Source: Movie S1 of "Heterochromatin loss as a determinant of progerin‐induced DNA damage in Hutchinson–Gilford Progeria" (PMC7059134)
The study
The authors use a doxycycline-inducible system to express progerin, the truncated lamin A that causes Hutchinson-Gilford progeria, in normal human dermal fibroblasts. They restrict its expression to chosen parts of the cell cycle and examine chromatin, DNA damage and proliferation.

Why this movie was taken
To follow DNA damage sites live in progerin-expressing fibroblasts carrying mCherry-BP1-2 (mCherry fused to amino acids 1220-1711 of 53BP-1), which marks damage sites as foci. The cells had been arrested in G1 by confluence, then released by sparse plating. Single panel, wide-field time-lapse, one image every 30 min; the printed clock runs from 0 to 113 h. No scale bar is visible. Red is presumably mCherry and green the transmitted-light image; the yellow outlines and the smaller pale outlines inside some of them are probably software segmentation of nuclei and foci. The file has no caption, so these colour readings are inferred.

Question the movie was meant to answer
Do DNA damage foci appear in these cells, when, and how do cells with and without foci behave over time?

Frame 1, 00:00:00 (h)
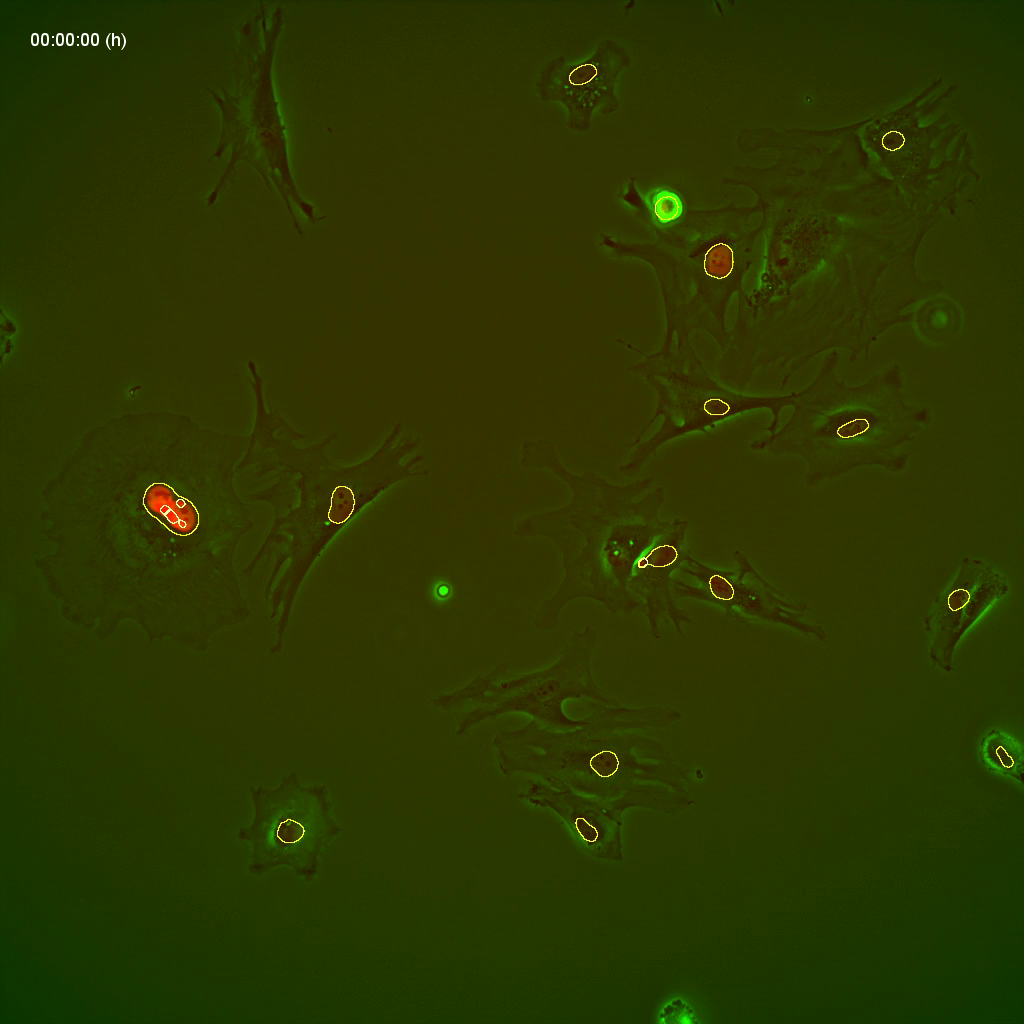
These are human dermal fibroblasts, crawling connective-tissue cells that stop in G1 when crowded and re-enter the cycle when given space. Progerin keeps the farnesyl anchor that mature lamin A loses, so it lodges at the nuclear envelope; in other work it disturbs the lamina and chromatin and promotes DNA damage, often linked to replication. The mCherry-BP1-2 fragment carries 53BP1's chromatin-binding region, which recognises histone marks around double-strand breaks. Without damage it spreads through the nucleoplasm; at breaks it concentrates into foci. The experiment asks whether foci arise as cells leave G1 and whether they affect division.

The cells are sparse, and most are attached and spread with protrusions, so contact inhibition should be relieved, though the frame cannot show cycle stage. Most nuclei carry weak reporter without obvious foci. One nucleus with more reporter has an even signal broken by darker patches, probably nucleoli. The exception is a very broadly spread cell with the strongest reporter, in a large nucleus pinched at its waist, either lobed or two touching nuclei. It has several marked internal spots: possibly pre-existing damage, but high expression could also make uneven signal register as foci. A rounded, refractile cell may be in mitosis, loosely attached or dying; later behaviour should distinguish these.

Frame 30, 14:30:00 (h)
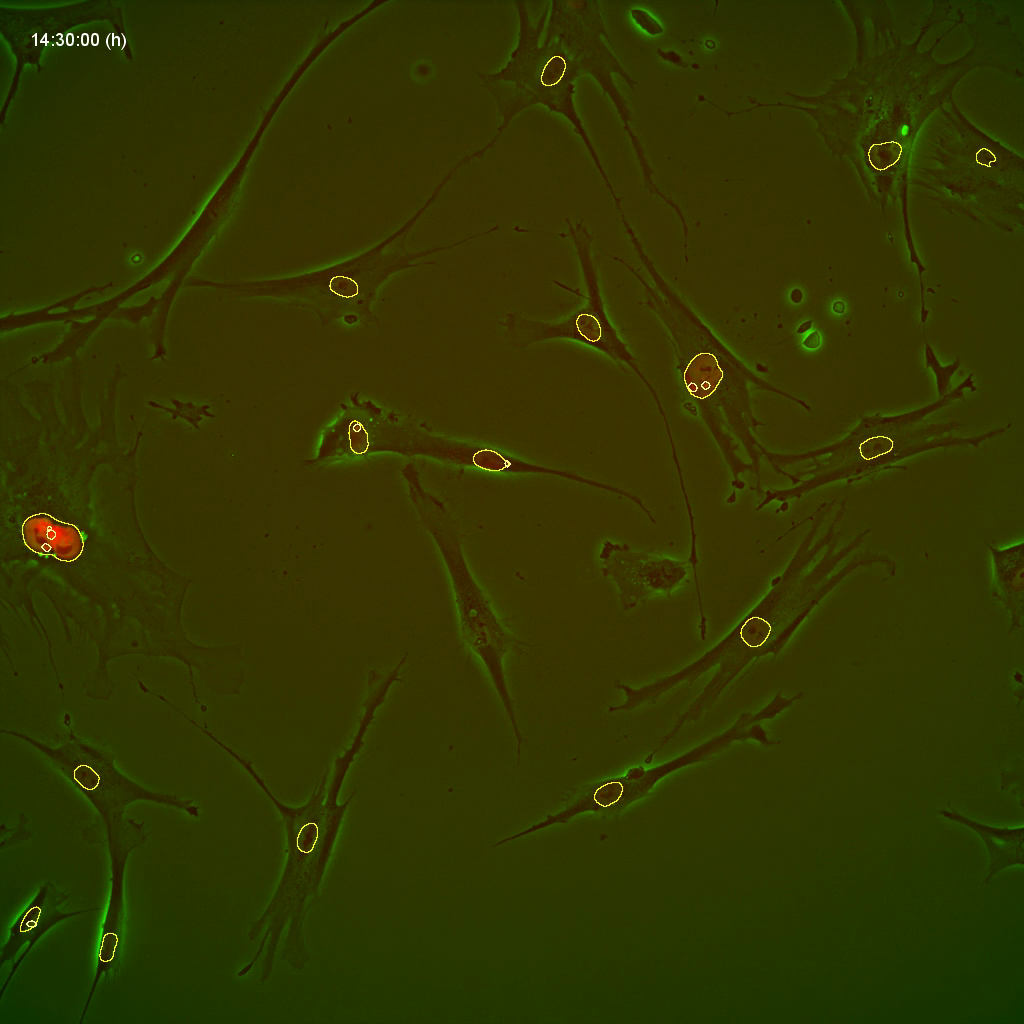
The fibroblasts are polarising and migrating, while clear division and a general appearance of damage foci are not evident. Over the first several hours, broad cells become spindle-shaped with long processes, consistent with actin-driven extension and slow rear release. One cell stretches a very long tail, then retracts it late in the interval, leaving a fragment behind. In other work, fibroblasts released from G1 need roughly 15 to 24 h to start replicating, so the lack of visible mitoses is unsurprising.

The rounded cell most likely attached and spread, since a single flat nucleus appears there by 2.5 h.

The strongest expresser keeps marked spots throughout and stays broadly spread without dividing. Its two lobes are repeatedly outlined as separate bodies from 1.5 h onward, which favours a binucleate cell; a deeply lobulated nucleus, as progerin can cause, remains possible. Failed division could have left such a cell already damaged before release, but that is a guess. The second-strongest nucleus has enlarged, possibly through flattening or growth, and carries one or two marked spots from 13 h, still present at 14.5 h. This could be the start of new damage; isolated marks in weak nuclei need to persist before they count.

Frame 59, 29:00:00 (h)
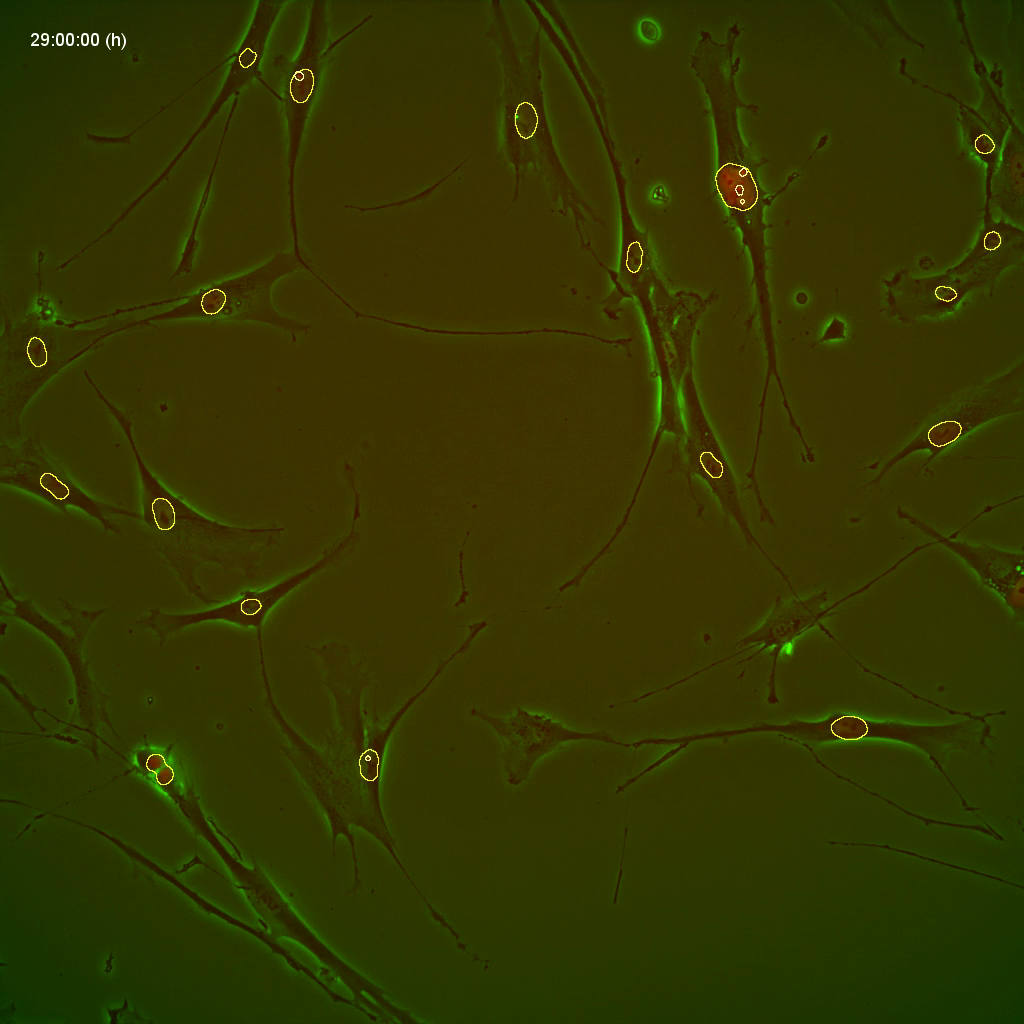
One fibroblast mounts a sustained DNA damage response while its neighbours begin dividing. The marks in the second-strongest mCherry-BP1-2 nucleus rise to about four by 17 h and roughly eight at 19.5 to 22 h, then fall to three by 29 h. Reporter gathering at many sites fits 53BP1 recruitment to breaks. The timing falls where released fibroblasts often enter S phase, so replication stress is a plausible source, but nothing here marks replication. The decline probably reflects repair, though software detection also varies. This cell keeps migrating with one large nucleus and does not divide.

The first mitoses are unambiguous. A weak, unmarked cell is flat at 24.5 h, round at 25 h, a doublet at 25.5 h, and has two flat nuclei moving apart by 26.5 h. A second is a bright doublet at 26 h. The damaged cell's immediate neighbour rounds up at 26.5 h and has two nuclei by 27 h, and a fourth cell divides at 28.5 to 29 h. Their clustering about 25 to 29 h after release fits cells leaving G1 together, and implies that these replicated while the damaged cell was gaining foci.

The strongest expresser leaves the field undivided. Most weak expressers lack lasting marks, but faint foci could be missed.

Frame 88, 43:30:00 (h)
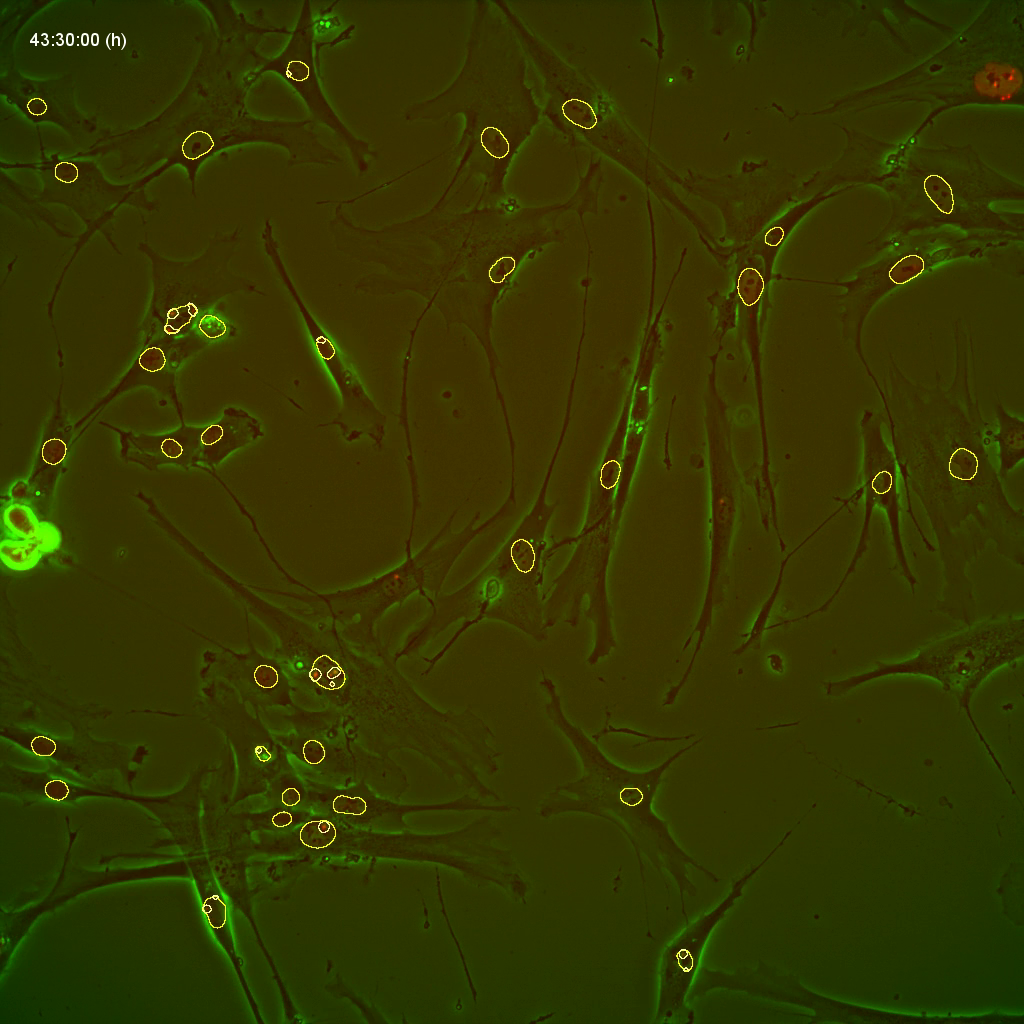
The first wave of divisions continues among weak expressers. At least seven cells round up and give paired nuclei between 30 and 43.5 h, usually within half an hour, and outlined nuclei rise from about 18 to 35, with some immigration and a few outlines on debris. Two nuclei inside one small cell may be finishing cytokinesis.

The damaged fibroblast does not join in. Its single large nucleus keeps several mCherry-BP1-2 foci while migrating to the field's edge, where bright, large foci remain visible without outlines. Persistence weakens my earlier repair reading: some breaks probably stay unrepaired and keep a checkpoint active, though arrest is not yet proven.

Two weaker expressers in the crowded cluster also hold marks: one has a single mark for about 8 h, and another, irregular nucleus has several for about 6 h. The latter could partly be nuclear lobes or micronuclei.

A strong expresser entering at the opposite edge from 40.5 h behaves differently. It carries two small marks at 41.5 and 42 h, its reporter is coarsely granular at 42.5 h, probably as chromatin condenses, and it is a bright sphere at 43 h and several refractile bodies at 43.5 h. Mitosis is likelier than blebbing death. If so, a few marks do not always stop division, although uneven chromatin could have mimicked foci.

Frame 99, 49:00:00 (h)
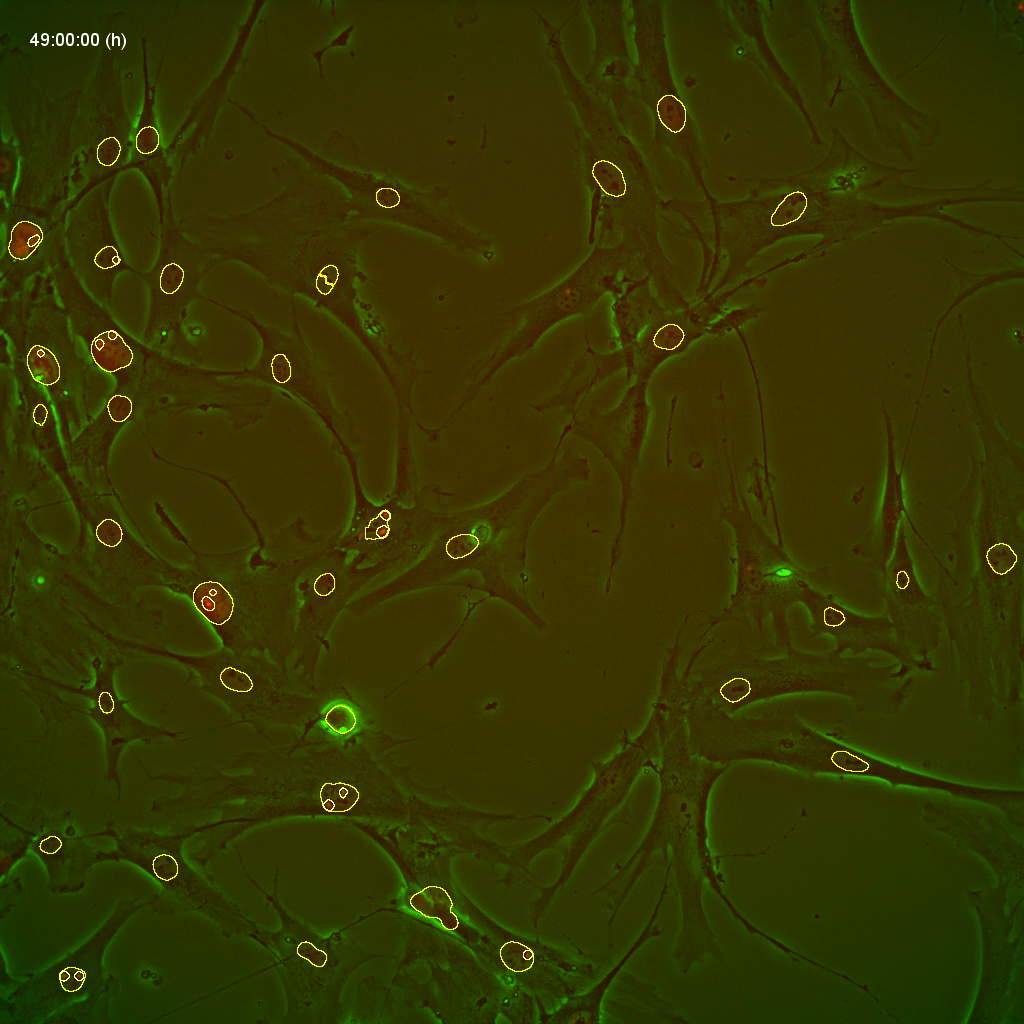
The strong mCherry-BP1-2 expresser completes mitosis at the field's edge. By 44.5 h two large reporter-bright nuclei lie side by side, and by 46 h they occupy separate, spreading daughters. Each carries a mark at its first flat appearance, and by 49 h each has two, one prominent. The mother had two small marks an hour before rounding, so damage may have preceded this division. In other work, 53BP1 is kept off chromatin during mitosis and reassembles in new G1 daughters as bodies that shield DNA left under-replicated in the previous S phase, often in both sisters (PMC5751214). That is my best guess here, although strong expression makes foci easier to detect. Damage marks therefore do not always prevent division, and they can appear soon after it.

The small binucleate cell also completes cytokinesis, its daughters moving apart. Another cell rounds up at 49 h, probably entering mitosis.

Two weaker expressers in the cluster keep their single or multiple marks without dividing, which suggests lasting lesions. Another nucleus stays fragmented, with marks around its rim, favouring lobes or micronuclei. The earlier damaged fibroblast has almost left the field, still undivided.

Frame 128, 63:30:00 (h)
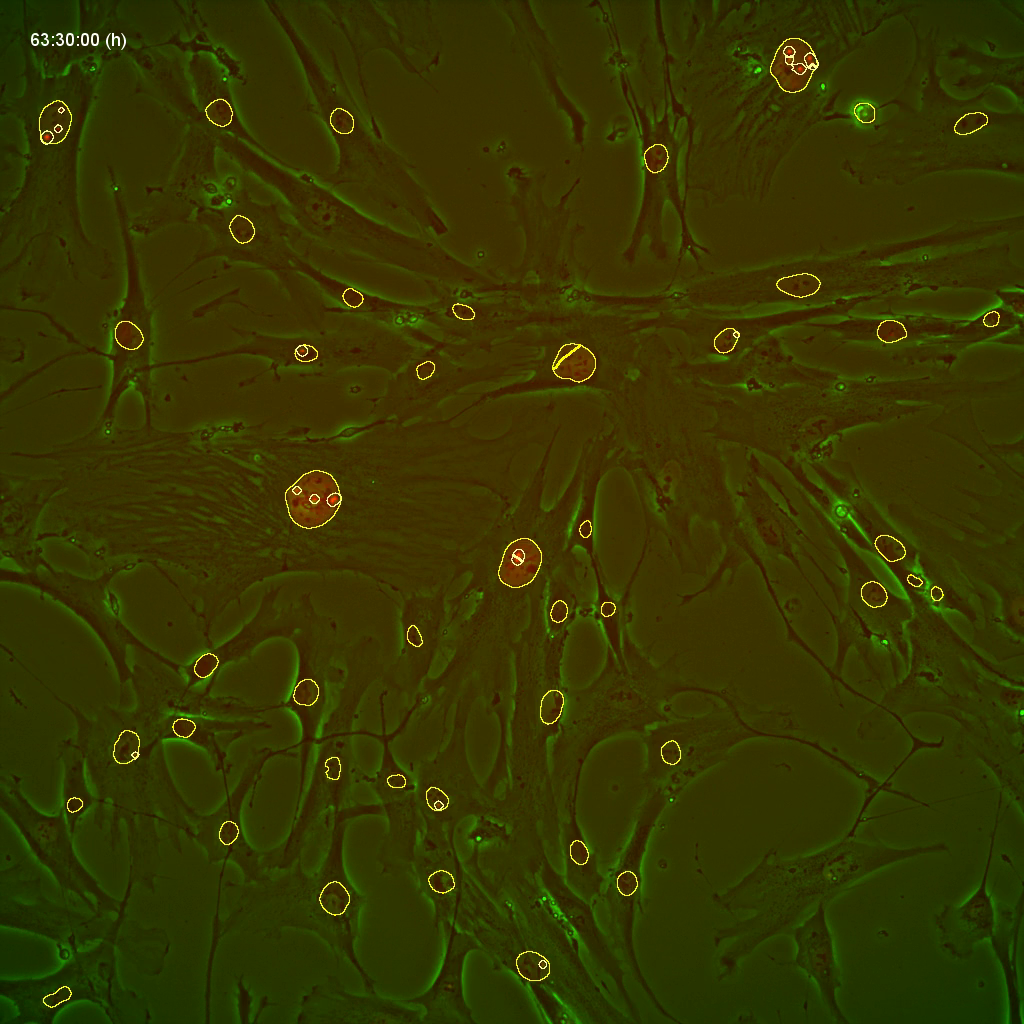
The two daughters of the strong mCherry-BP1-2 expresser now diverge. One keeps a prominent focus throughout to 63.5 h, often outlined as a merged pair. Its sister loses foci stepwise: two or three marks until 50.5 h, one shrinking mark to 60.5 h, and none from 61 h. This orderly decline, over about 16 h after birth, fits repair of inherited lesions better than detection flicker. In another cell line with a 53BP1 reporter, only one sister had a focus after 29% of divisions, and focus-bearing cells had a longer G1 (PMC5364389). Neither daughter has divided again, but about 19 h is too short to call arrest.

A very broad, striated fibroblast with an outsized nucleus enters and keeps three foci from about 52.5 h, though unoutlined at the edge at 55 to 56 h. Its size and persistent damage suggest senescence-like arrest, which this movie cannot confirm. Another strong expresser with clustered foci appears where the damaged, undivided fibroblast left, possibly the same cell returning.

Weak expressers keep cycling: at least ten divide between 51 and 63 h, mostly from unmarked nuclei. One mother has a single mark at 61 and 61.5 h, none at 62 h, and two daughter nuclei at 63 h, so a brief focus need not block mitosis. Outlines rise from about 36 to 45, partly perhaps through immigration.

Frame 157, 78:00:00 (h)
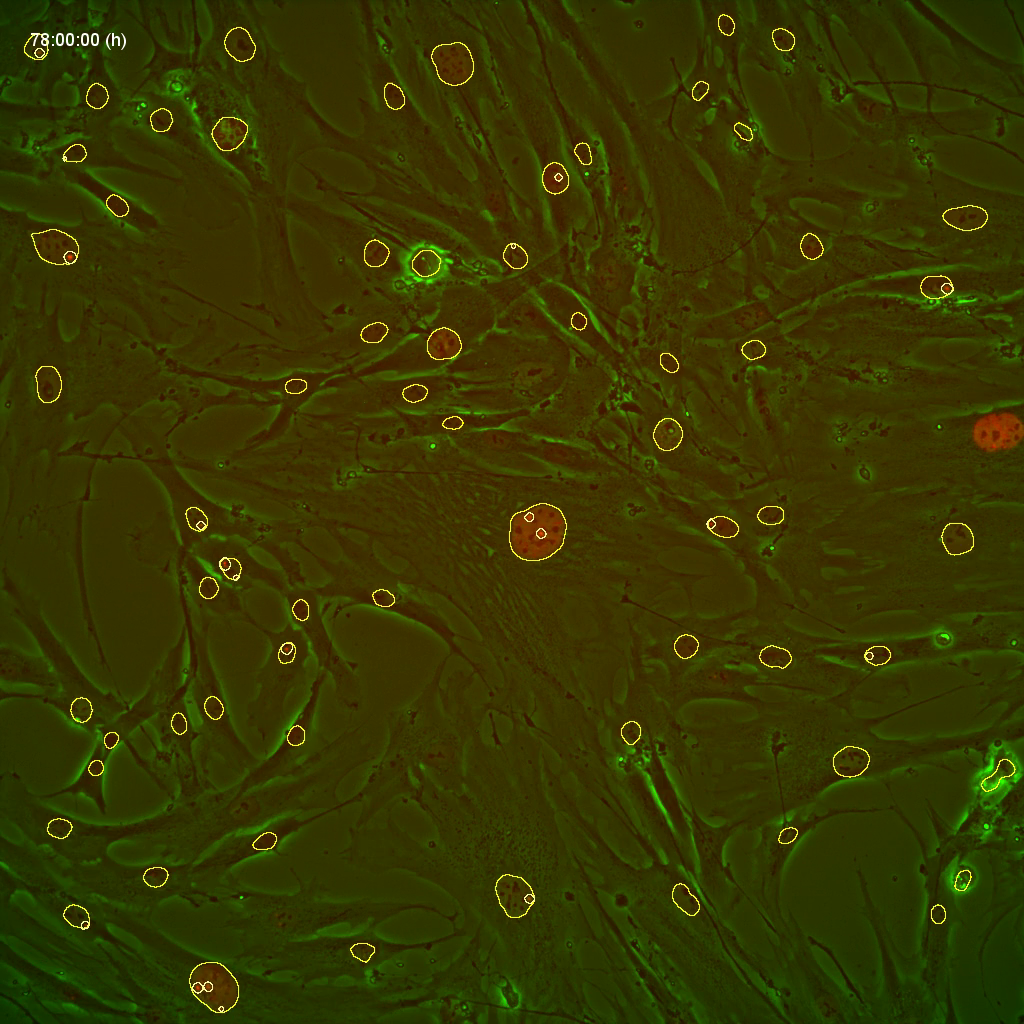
Weakly expressing fibroblasts keep dividing, and one cell with foci divides too. A weaker mCherry-BP1-2 expresser gains one to three marks from 67.5 h, still marked at 70 h; by 71 h it has two reforming nuclei, and one daughter keeps a mark to 72.5 h while the other shows none. Probably lesions made before mitosis passed to one daughter. Elsewhere unmarked cells divide: three bright, rounded cells at 68.5 h give way to small nuclei within about an hour. Outlined nuclei rise from about 45 to 65, immigration and debris contributing.

The broad, striated fibroblast loses its largest focus, which shrinks from 70 h and is gone by 71 h, while two others persist about 25 h after foci were first marked. Some lesions therefore seem to resolve while others stay, perhaps holding a checkpoint. The clustered-focus expresser leaves undivided by about 71 h. A weaker cell with a pear-shaped nucleus goes from three marks to one prominent focus, also without dividing. Another weaker, fairly large nucleus enters with a single rim focus, held from 74.5 h.

The sisters remain different: one carries one to three marks, the other none. Yet neither has divided in about 33 h, so losing visible foci has not been enough for prompt re-division; both may be slow or arrested.

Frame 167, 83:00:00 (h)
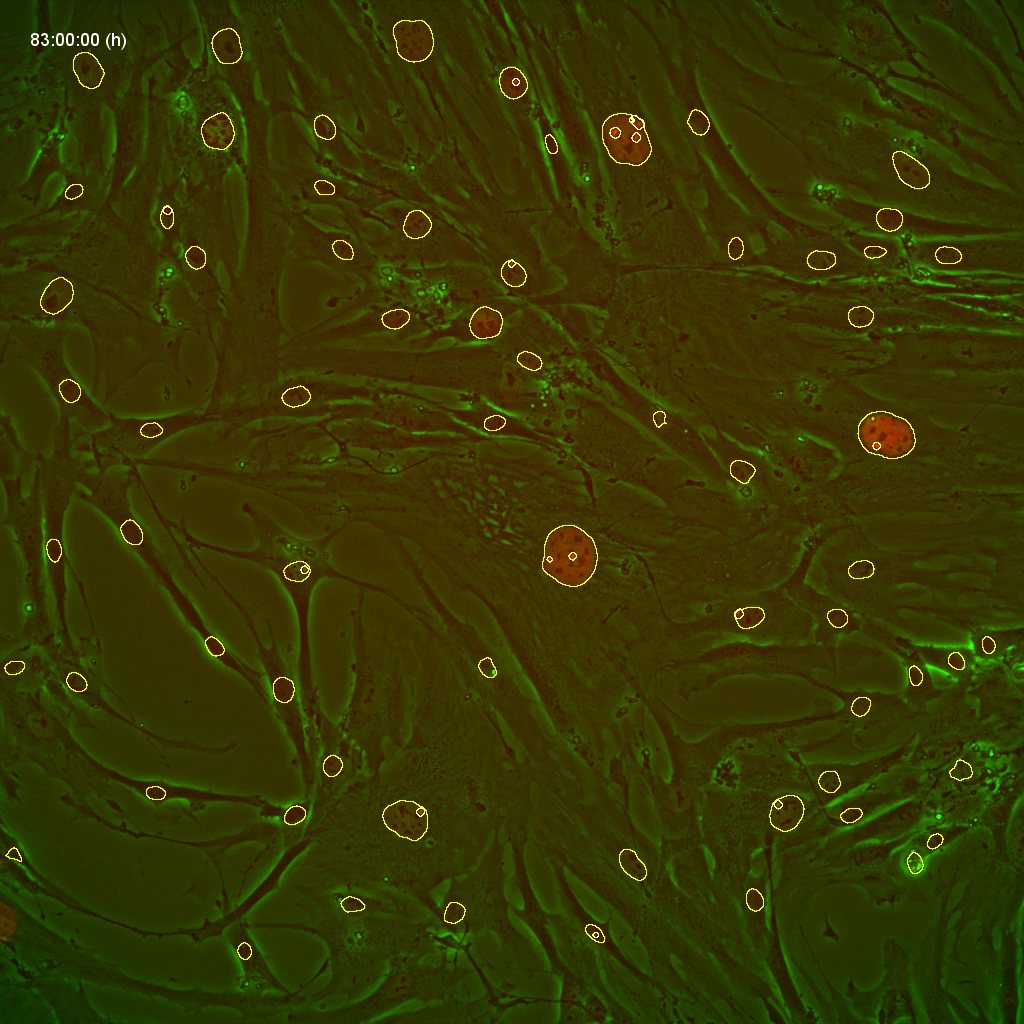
Weak expressers complete mitosis quickly, while the strong mCherry-BP1-2 expressers with foci stay undivided. One weak expresser with no marked focus goes from flat at 78 h to rounded at 79 h, shows paired nuclei at 79.5 h, and has spreading daughters by 80.5 h. Brief marks on that pair vanish within an hour, so they are probably detection noise rather than inherited damage. Other cells round up, yet outlined nuclei stay in the 60s, so departures probably offset births.

The focus-bearing daughter of the earlier strong mother reaches the field's edge with two clear foci at about 83 h, undivided some 38 h after birth. Its sister, still without foci, has not divided either. Both behave as if a checkpoint set in or before that mitosis outlasts the visible damage in one of them.

The broad, striated fibroblast still holds two or three foci, about 30 h after first marking, which strengthens the case for unrepaired lesions. Two more large, strongly expressing nuclei enter, one keeping three or four foci from 79.5 h and the other one from 80.5 h; their histories are unknown.

A weaker, fairly large nucleus gains one lasting focus from 79 h and another keeps its rim focus, so the link is not confined to strong expressers, although high reporter levels still favour detection.

